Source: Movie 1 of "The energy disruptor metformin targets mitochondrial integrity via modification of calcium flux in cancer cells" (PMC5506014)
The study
The authors treat cultured cancer cells, mainly the human prostate cancer line LNCaP, with the anti-diabetic drug metformin and examine stress responses, calcium handling and mitochondria.

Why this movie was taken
It belongs to the live calcium measurements. LNCaP cells were loaded with the dye Fluo-4AM (brighter when free calcium in the cell rises) for 15 min at 37 °C, kept in Tyrode solution and filmed on a Zeiss LSM510 Meta microscope. In these experiments 5 mM metformin is added at time 0. The frames show one cell on a black background in false colour; no colour key is given, but the scale presumably runs from blue (low signal) through green, yellow and red to white (high). Single panel, with no printed clock, scale bar or labels. The frame interval, the frame at which drug is added, and whether this cell was in normal or calcium-free medium are not stated.

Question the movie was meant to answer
Does the calcium signal in the cell change during the recording with metformin, and if so when, where and for how long?

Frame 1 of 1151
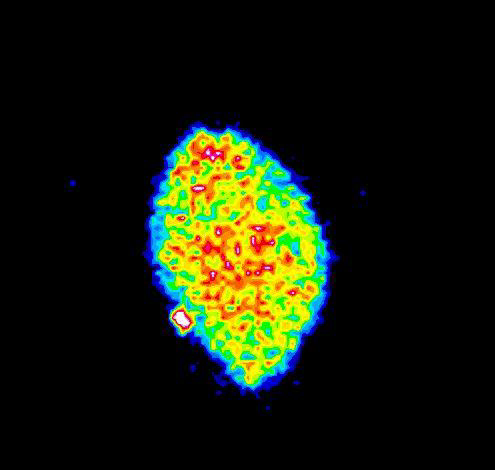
A single LNCaP prostate cancer cell reports its free calcium through Fluo-4, which esterases trap mainly in the cytosol, though some can enter the nucleus and organelles. Cells generally hold cytosolic calcium near 100 nM, thousands of times below the outside medium, using plasma-membrane pumps and the SERCA pumps that fill the endoplasmic reticulum (ER). Calcium can rise by release through ER IP3 receptors or by entry through membrane channels, including store-operated Orai channels, while mitochondria take up part of the load. Metformin is known to inhibit respiratory complex I, so the experiment asks whether this energetic stress disturbs that balance; when the drug arrives here is not known.

The cell appears to be at a starting level, with intermediate signal throughout its body and no wave front or sharply confined region of release. Somewhat stronger signal lies across the middle and near one end, probably where the cell is thicker or holds more dye; the weak rim fits a thinning edge. The fine mottling may be partly detector noise, so I would not call its small peaks calcium sparks. One saturated spot on the margin could be a dye-filled vesicle, a bleb or an adhering particle. Because Fluo-4 is not ratiometric, only change over time can show whether calcium is rising.

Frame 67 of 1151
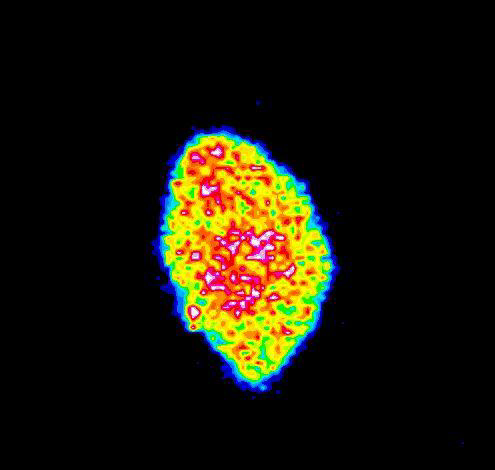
The cell holds its calcium steady for most of this interval, then Fluo-4 rises at the very end. Up to about frame 56 the small peaks keep changing place without building up, which supports reading them mostly as noise. By frame 67 signal is higher across nearly the whole cell, most strongly in a rounded central zone and less toward the pointed end.

If calcium is really rising, the ER may be releasing it or channels admitting it faster than pumps clear it. The central zone could be the nucleus, where calcium enters through nuclear pores and Fluo-4 often reads brighter, or perinuclear ER-rich cytoplasm. No wave front is visible, so the source cannot be placed.

One caution is that the cell's flank has shifted inward and the marginal spot has shrunk while the cell brightened. A focus change, perhaps from adding solution, could contribute, so the rise needs to persist before it counts as a response to metformin.

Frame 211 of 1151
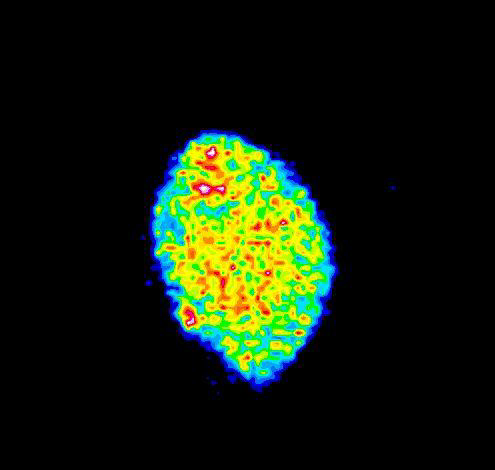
The cell completes a transient and contracts with it. Fluo-4 keeps rising to a peak near frame 79, has begun to fall by 91, passes its starting level near 155 and ends slightly below it by 211. A rise of about 15 frames and a slower fall fit a burst of ER release or channel entry that subsides while SERCA and plasma-membrane pumps clear the calcium, perhaps helped by mitochondrial uptake. The end below the starting level could be bleaching or dye loss.

The gain is much larger in a round central zone with a dimmer core than in the cytoplasm around it. That pattern fits a nucleus with a nucleolus, though no marker confirms it; in heart cells nuclear calcium follows the cytosol and Fluo-4 behaves differently in the nucleus (PMC6373492).

The cell's outline loses about 13% of its area as calcium rises and regains about half by frame 211. Calcium-activated actomyosin could pull the margins in, but a focus change could add to both. The signal already falls between frames 85 and 107 while the outline stays small, so shape alone does not explain the transient. Two spots near the rounded end stay in place, probably dye-rich compartments. Without the time of metformin addition, the transient could be a drug response, a disturbance or spontaneous.

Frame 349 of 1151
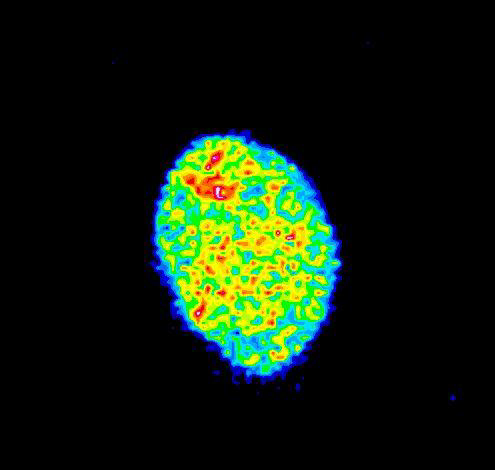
The cell shows no second transient, but its Fluo-4 signal does not simply rest: it sinks slowly and steadily through the whole interval, to well below its level at the start of the recording. The drift is many times the frame-to-frame flicker once frames are compared in groups. Calcium may be settling lower as SERCA and plasma-membrane pumps outpace release and entry, but bleaching or dye leaking out would give the same slow loss. There are no repeated oscillations and no sustained plateau.

The patches near the rounded end persist and dim in step with the cytoplasm around them, keeping about the same contrast. A shared loss of dye signal would do this, and the lasting position fits dye trapped in organelles, probably vesicles, ER or mitochondria, better than brief calcium release. The flank spot also fades and lies slightly inside the outline, making a compartment within the cell more likely than an adhering particle. The pointed end draws back gradually, leaving a dim fringe, and the cell becomes slightly shorter and wider, without blebbing.

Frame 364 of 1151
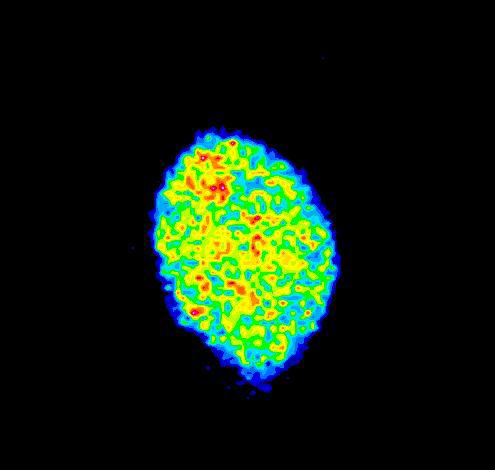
The cell holds its calcium balance over this short stretch, at the low level reached after the slow decline, with no new release or entry large enough to lift Fluo-4 above the flicker. Signal across the cell body stays level, and the small peaks in the cytoplasm move from frame to frame without spreading, so they give no evidence of local calcium puffs or a wave starting.

The pointed end varies in brightness and apparent sharpness from one image to the next, as a thin edge near the detection limit would. That variation says little about calcium. The tip itself remains drawn back compared with the start of the recording, with a dim fringe beyond it.

The patches near the rounded end and the flank spot stay in place while their brightness and fine shape fluctuate, which still fits dye held in organelles. If metformin is already present, it is not causing a visible calcium rise at this point.

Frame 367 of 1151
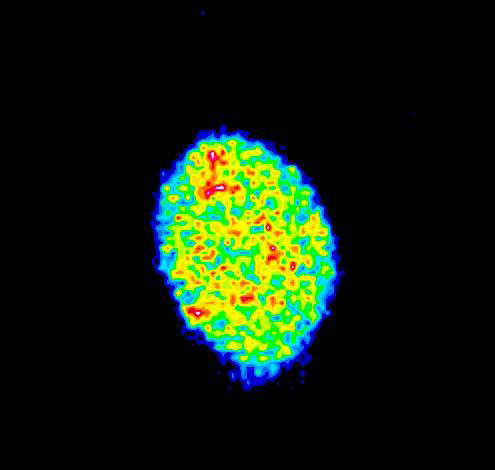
The cell shows no clear calcium event over these three frames. Fluo-4 reads low at frame 365 and slightly higher through much of the cell body at 367, including the cytoplasm toward the pointed end, but both values lie within the earlier flicker. This could be noise or the first step of a second rise. A real rise from ER release or channel entry should persist and build in the next frames, as the first transient did.

The patches near the rounded end and the flank spot read brighter but stay in place with no signal spreading from them, which still fits dye-holding organelles better than sites starting a wave. Small peaks in the central cytoplasm rearrange completely between images, as noise would. The faint tip looks more ragged, but at this signal level I would not call that blebbing or further retraction.

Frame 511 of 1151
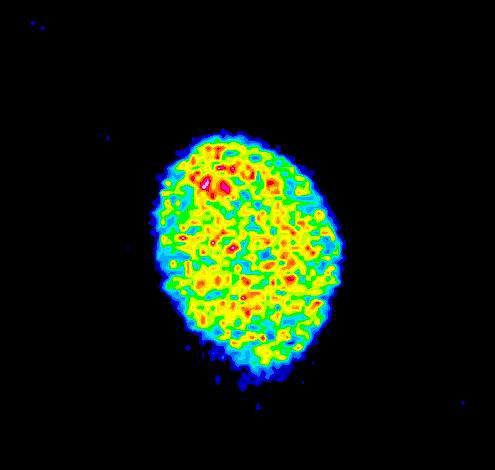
The cell's slow loss of Fluo-4 signal ends and turns around. The signal is lowest near frames 380 to 400, so the brightening at frame 367 was not a second transient, and it then edges upward, with a small but consistent gain from about frame 460 to 511. The step between neighbouring frames stays within the flicker; only averages over many frames show the turn. Bleaching would continue downward, so calcium release or entry probably now slightly exceeds clearance, although continuing de-esterification of the dye or focus drift could also lift the signal. The gain has no front or spreading source.

The flank spot keeps fading, as it has since early in the recording, and by the end is only weakly visible against cytoplasm that is not dimming. A small dye-holding vesicle is probably losing its dye or leaving the optical section; a local fall in calcium is also possible. The patches near the rounded end vary in shape but stay in the same region. The cell continues to become slightly shorter and wider, without blebbing.

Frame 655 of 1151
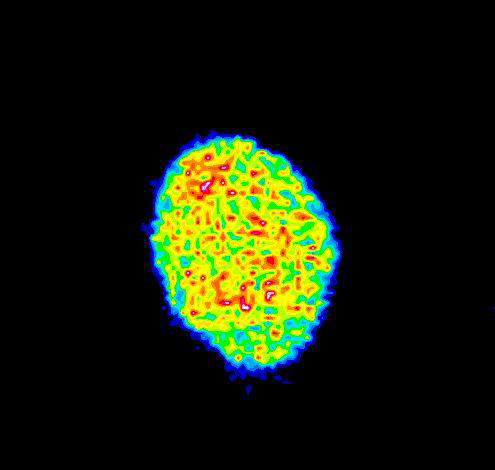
The cell's calcium signal creeps upward through this whole interval, continuing the turn that began before frame 511. Fluo-4 is already higher by frames 540 to 560 and gains at about the same rate to 655, with more of the body at raised signal and fewer dim patches. Each step is within the flicker, but the sum is not. Even so, the cell is still just below its level at the start of the recording, so this is so far a recovery from the low point. Bleaching would push the signal down, though continuing de-esterification of the dye or a small focus drift could raise it.

If calcium is rising, this slow climb differs from the first transient and better fits a small persistent leak or entry, or slightly weaker clearance, than a burst of ER release. SERCA and plasma-membrane pumps need ATP, and metformin lowers ATP in LNCaP cells (PMC4558177), so the drug could contribute, but that is a guess.

One spot between the centre and the pointed end, and another on the flank nearby, become steadily clearer in fixed places from about frame 580. They are probably compartments gaining dye or calcium, since nothing spreads from them. The rounded-end patches persist, and the outline shows no blebbing.

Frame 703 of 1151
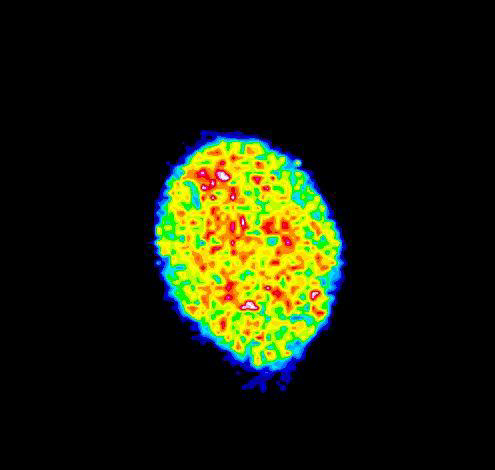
The cell's slow calcium climb continues at about the same pace. Fluo-4 reads a little low at frames 677 to 679, which is only flicker, and the average still rises to frame 703, where the cell is back at its level from the start of the recording. Leak or entry therefore still slightly exceeds clearance, without a burst of release. This is no abrupt failure of calcium control: the pumps probably still have enough ATP, which glycolysis could supply even if metformin has slowed complex I.

The spot between the centre and the pointed end recurs in almost the same place throughout, weakening at frame 687 and strong again at 703, and on average it stands out more than before. A fixed organelle holding dye, perhaps also taking up calcium, is likely; repeated local release from ER is possible, but nothing spreads from it. The flank spot near that end also persists, as do the patches near the rounded end. The cell shows no clear swelling or blebbing.

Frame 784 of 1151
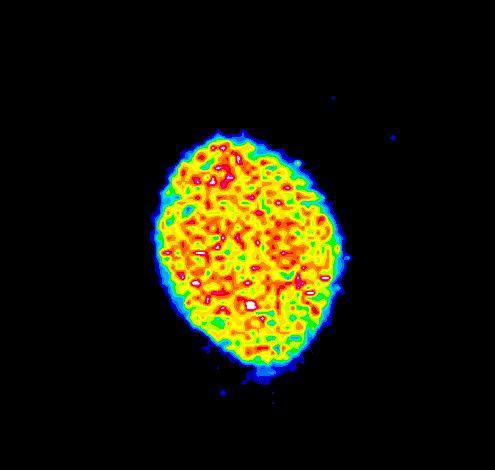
The cell's slow calcium climb carries on without a break. Fluo-4 rises at about the same rate from frame 703 to 784, and the cell is now above its level at the start of the recording, so the change is more than a recovery from the earlier low. The gain reaches the centre and the cytoplasm around it, with fewer dim patches and no wave front, so it fits a cell-wide cytosolic rise better than dye collecting in one organelle. The outer cytoplasm gains about as much as the centre, unlike the first transient, which was strongly central.

A gradual, uniform rise suggests that a small ER leak or plasma-membrane entry is outpacing clearance. Metformin could favour this by limiting ATP for the SERCA and plasma-membrane pumps, but the movie cannot test that. The background outside the cell does not rise, so it does not explain the gain.

The spot between the centre and the pointed end stays in place, as do the rounded-end patches, still fitting fixed compartments. The cell shows no clear swelling or blebbing.

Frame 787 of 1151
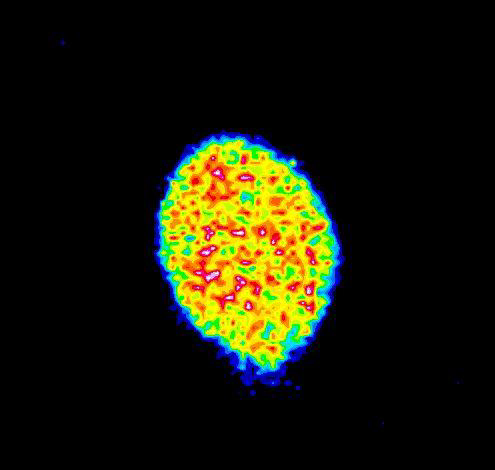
The cell holds its slightly raised calcium level over these three frames, with no burst of release. Fluo-4 across the body stays close to its value at frame 784. The stretch is far too short to show whether the slow climb continues, so it says nothing new about the balance of leak or entry against clearance. Strong peaks gather in the mid-body cytoplasm along one flank, while the pointed end and parts of the margin read a little lower. These opposite local changes are within the flicker and have no spreading front, so I would not call them calcium puffs or a redistribution of calcium.

The peak between the centre and the pointed end shrinks but keeps its place, and the rounded-end patches persist less strongly. Both still fit fixed dye-holding compartments whose apparent strength varies with noise. The specks outside the cell appear in new places, as detector noise would. The faint, ragged fringe at the tip resembles earlier frames and is not evidence of blebbing or membrane leakage.

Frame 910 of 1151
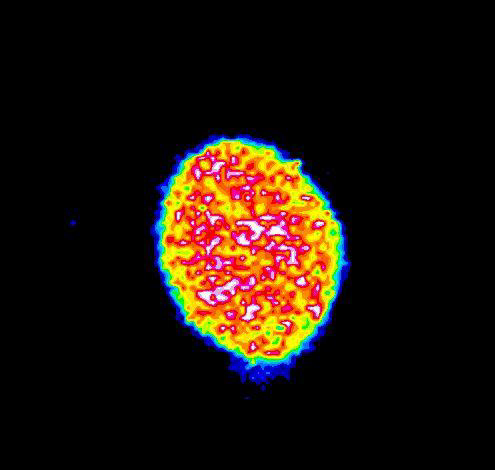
The cell's calcium now rises faster. Fluo-4 is nearly level at first, takes a small step up near frames 815 to 817 and then climbs to 910 at well over one and a half times the earlier pace, far beyond the flicker. The gain reaches both the centre and the surrounding cytoplasm, is only slightly larger in the centre, and shows no wave front. The outline barely changes, the background does not rise, and the faint fringe at the tip does not brighten along with the body, so focus drift or rising background is a poor explanation.

Release or entry therefore outpaces clearance by a growing margin. The slow build, unlike the first transient, fits persistent ER leak, store-operated entry or weakening ATP-dependent pumps, which metformin could promote; the movie cannot separate these. The small central excess may again be nuclear calcium or nuclear dye, or simply thickness. Fixed compartments toward the pointed end persist, while the rounded-end patches stand out less as the cytoplasm around them brightens. The cell shows no clear swelling or blebbing.

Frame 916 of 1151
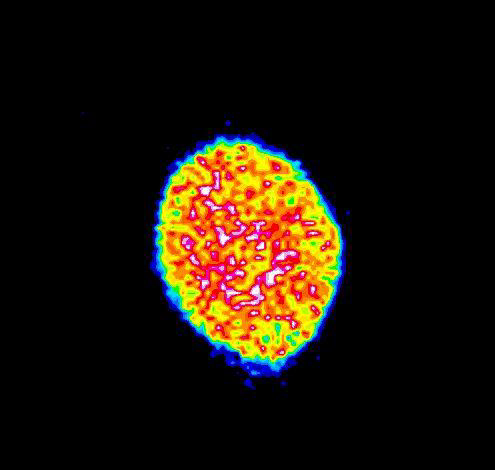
The cell keeps its calcium raised through these six frames, but the climb does not visibly continue. Fluo-4 stays high across the body and slightly higher in the centre, reading only a little lower at frame 916, a difference within the flicker. Leak or entry is therefore not being overtaken by clearance through SERCA and plasma-membrane pumps; the stretch is too short to call a plateau.

The large merged patches at frame 910 break up by the next frame and others form elsewhere, so they are mostly noise on a raised cytosolic signal. Nothing spreads from them as a wave. Small dim areas near the pointed end are clearer at frames 915 and 916, perhaps dye-poor organelles or noise. The cell shows no swelling or blebbing.

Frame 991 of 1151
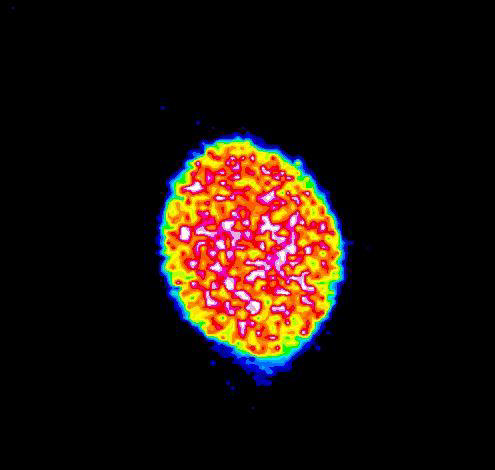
The cell's calcium resumes its climb, so the level at frame 916 was a pause or flicker rather than the start of a plateau. Fluo-4 gains little by frame 929, then rises through frames 941 to 991 at about the same pace as before frame 910, with more of the body near the top of the scale. By about frame 970 the cell body reaches the peak level of the first transient, and it shows no sign of clearing. Leak or entry still exceeds clearance, and because the strongest patches reach the scale's limit, though only a few percent of the cell, any further rise there would be slightly underestimated.

The patches rearrange from frame to frame, with no wave spreading. The central excess is smaller than at the first peak because the surrounding cytoplasm has risen nearly as much. The dim areas near the pointed end fade by frame 953, arguing against stable dye-poor organelles. The small flank spot near that end persists, probably a dye-holding compartment, while the rounded-end patches no longer stand out. The cell shows no swelling or blebbing, and its retained signal argues against gross membrane rupture.

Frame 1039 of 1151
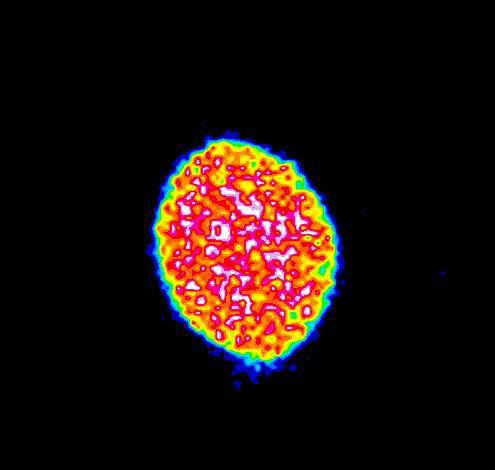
The cell's calcium is still climbing, perhaps a little more slowly than before frame 991. Fluo-4 edges up through frames 1015 to 1031, with less intermediate signal across the body, and stays there at frame 1039. Each step is close to the flicker, but the average gain over the interval is clear, so a plateau is not established. Only a few percent of the cell is at the scale's limit, so saturation hides little of the rise.

The clear elevation has now lasted over 200 frames since frame 828, whereas the first transient cleared in under 100. A single ER release would normally be pumped away, so continuing entry, perhaps store-operated, or weakened SERCA and plasma-membrane pumps is more likely. Entry would require calcium in the medium, which is not stated.

The large saturated patch at frame 1015 breaks up by 1023 without spreading, so it is probably noise on raised cytosolic signal. The cell shows no swelling, blebbing or loss of dye.

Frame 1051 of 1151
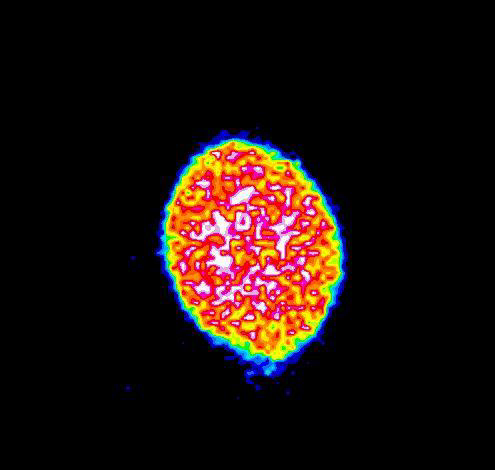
The cell holds its calcium at the raised level, with no fast release and no recovery toward rest. Fluo-4 stays high throughout the body. Slightly more of the centre reaches the scale's limit from frame 1047, a gain of the size expected if the slow climb is continuing, but ten frames are too few to separate it from flicker. Continuing entry or ER leak is at least matching whatever clearance SERCA and plasma-membrane pumps can still provide.

The strongest patches rearrange in every new image without any front spreading from them, so they do not mark calcium puffs. The modest central excess still fits nuclear calcium or dye, or simply a thicker cell body. The cell shifts slightly sideways and one flank moves in a little, with no swelling, blebbing or loss of dye, so its membrane still appears intact.

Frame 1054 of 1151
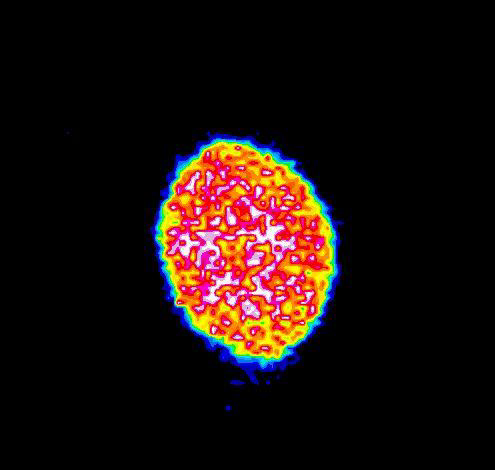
The cell keeps its calcium raised across this very short interval. Fluo-4 is about as strong as before through the body, again highest in the central region and lower at the margins. There is no sign of fast release or recovery, but so few frames cannot show whether entry or ER leak is balanced by clearance or still slightly ahead of it. The strongest patches rearrange completely in one step with nothing spreading from them, as noise on a high cytosolic signal would.

The clearer change is in position. Both flanks and the rounded end move sideways together by a small amount while the pointed end stays nearly in place, so the cell seems to tilt slightly rather than shrink. It may be loosely attached and held near that tip, or the stage or solution may have moved. The fringe at the tip is weaker and the tip looks blunter, but one image is not enough to show retraction, and the cell shows no swelling or blebbing.

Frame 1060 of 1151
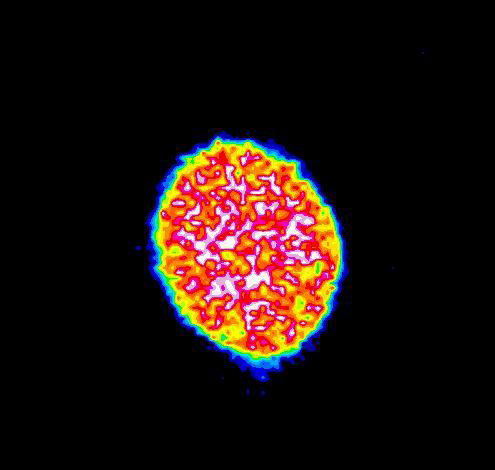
The cell still holds its calcium high, with no visible release or recovery over these few frames. Fluo-4 stays strong through the body and weaker at the rim, and its brightest patches rearrange without a spreading front. A few more dim specks appear near the margins, but they change place and do not establish a fall.

The cell's outline changes more than its calcium. One flank moves back out by frame 1055 and the opposite flank then edges outward, leaving the cell about 5% broader at about the same length. This weakens my reading of a sideways tilt at frame 1054. Mild swelling is possible if ATP shortage slows the Na⁺/K⁺ pump and the cell gains salt and water, but that is a guess; a small roll, flattening or focus change would look the same in one optical section, and a step this sudden fits those better. The broadening needs to persist. The tip's fringe is partly back, so retraction is unlikely, and no bleb or dye loss is visible.

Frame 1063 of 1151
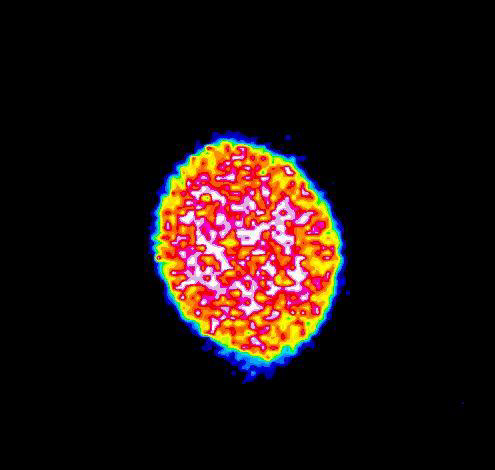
The cell keeps its calcium high over these three frames, with no sign of fast release or recovery. Fluo-4 reads slightly stronger through the centre and slightly weaker in the cytoplasm toward the tip and along one flank, but these opposite differences are within the flicker. The saturated patches rearrange again with nothing spreading from them. Continuing entry or ER leak at least matches the remaining SERCA and plasma-membrane pumping; three frames cannot tell a steady level from a slow climb.

The cell stays about as broad as at frame 1060, with only slight changes along the flanks. The broadening therefore has not reversed, but it does not grow either, so it gives no added support for progressive swelling from a failing Na⁺/K⁺ pump; a small roll or focus change remains as likely. The fringe persists at the tip, and the cell shows no bleb or dye loss, so its membrane still appears intact.

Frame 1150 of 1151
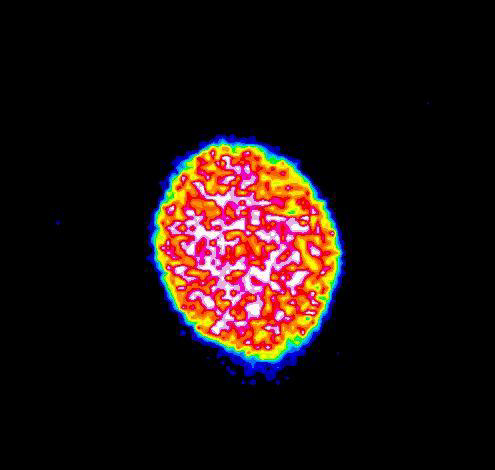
The cell's calcium makes a last small gain and then levels off, still raised at the end of the recording. Fluo-4 edges up to about frame 1100 and is then flat to 1150, with no recovery toward rest. The saturated patches rearrange with no front and cover only about 6% of the cell, so saturation could hide a small further gain but not a large one. Calcium held this long suggests that continuing entry or ER leak is now balanced by clearance at a new, higher level, perhaps with weakened SERCA or plasma-membrane pumping.

The cell's width narrows and widens again without a trend, so the broadening at frame 1060 was probably small movement or focus jitter, not swelling. With no blebbing or dye loss, the membrane appears intact.

Overall, the cell shows one early, mainly central transient with a brief contraction, a slow sag to a low near frame 400, then a slow cell-wide rise that passes its starting level near 703 and levels off near 1100. It also rounds up throughout. That sequence could reflect metformin's energetic stress, but without the addition time or an untreated cell, this movie cannot show cause.

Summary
An LNCaP cell keeps cytosolic calcium low by balancing ER release and plasma-membrane entry against SERCA and plasma-membrane pumps, with mitochondria absorbing part of the load. Fluo-4 reports that balance as relative change, not concentration. The cell starts at an intermediate level and stays steady to about frame 62. Calcium then rises within about 15 frames to a peak near 79, strongest in a round central zone, while the outline loses about 13% of its area. The signal passes its starting level near 155, so clearance works at this stage. It then sags slowly, through lower calcium, bleaching or dye loss, to a low near frame 400. From about 460 it climbs almost without a break, back to its starting level near 703, faster after about 815, past the first transient's peak level near 970, and level only from about 1100 to the end. Release or entry therefore outpaced clearance and then probably balanced it at a higher level. Metformin lowers ATP in LNCaP cells (PMC4558177) and could weaken the pumps, but that is a guess. The membrane appears intact, without blebbing or dye loss.

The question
The movie answers this partly. Yes, the Fluo-4 signal changes: a transient over about frames 63 to 155, then a slow rise that begins near 460, exceeds the starting level after 703 and is still present at 1150. The transient is strongest in the centre; the late rise lifts the outer cytoplasm about as much as the centre. Neither shows a wave front or a visible starting site. Frames 391, 703, 910 and 1150 show the late rise best. Its full size is slightly uncertain because up to about 6% of the cell reaches the scale's limit and the colour scale is not calibrated, and its duration is known only in frames. The movie cannot show that metformin caused either event, or separate entry from ER release, because addition time, medium and an untreated control are missing.

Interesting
First, the cell clears the early rise but not the late one. Different sources or failing clearance could explain this. In other cell lines metformin builds up and inhibits respiration slowly, over hours (PMC4148174), which makes ATP loss a doubtful cause of the quick transient; the movie's time scale is unknown. The difference between the rises is fairly certain in this cell; its cause is not. Timed addition with vehicle controls, calcium-free medium, Orai or IP3-receptor blockers, and an ATP sensor alongside calcium imaging would test it.

Second, the two rises differ in place. The early one is concentrated in a round zone with a dimmer core, which fits a nucleus with a nucleolus; the late one is nearly uniform. A release near the nucleus followed later by general entry or leak could do this, but Fluo-4 behaves differently in the nucleus (PMC6373492), and a focus change could have exaggerated the early pattern. Confidence in the pattern is moderate and in the cause low. A nuclear stain, ratiometric dye and nucleus- or ER-targeted sensors would help.

Third, the cell contracts with the transient and rounds up throughout: its length-to-width ratio falls from about 1.5 to 1.26, and the pointed end is mostly a dim fringe by 367, before the late rise. The fastest shortening coincides with the transient, so calcium-activated contraction may have loosened the tip, with slow loss of adhesion afterwards. Confidence is moderate for the shape change and low for the cause, since tilt or focus could mimic it. Z-stacks with membrane, myosin and adhesion markers would distinguish them.

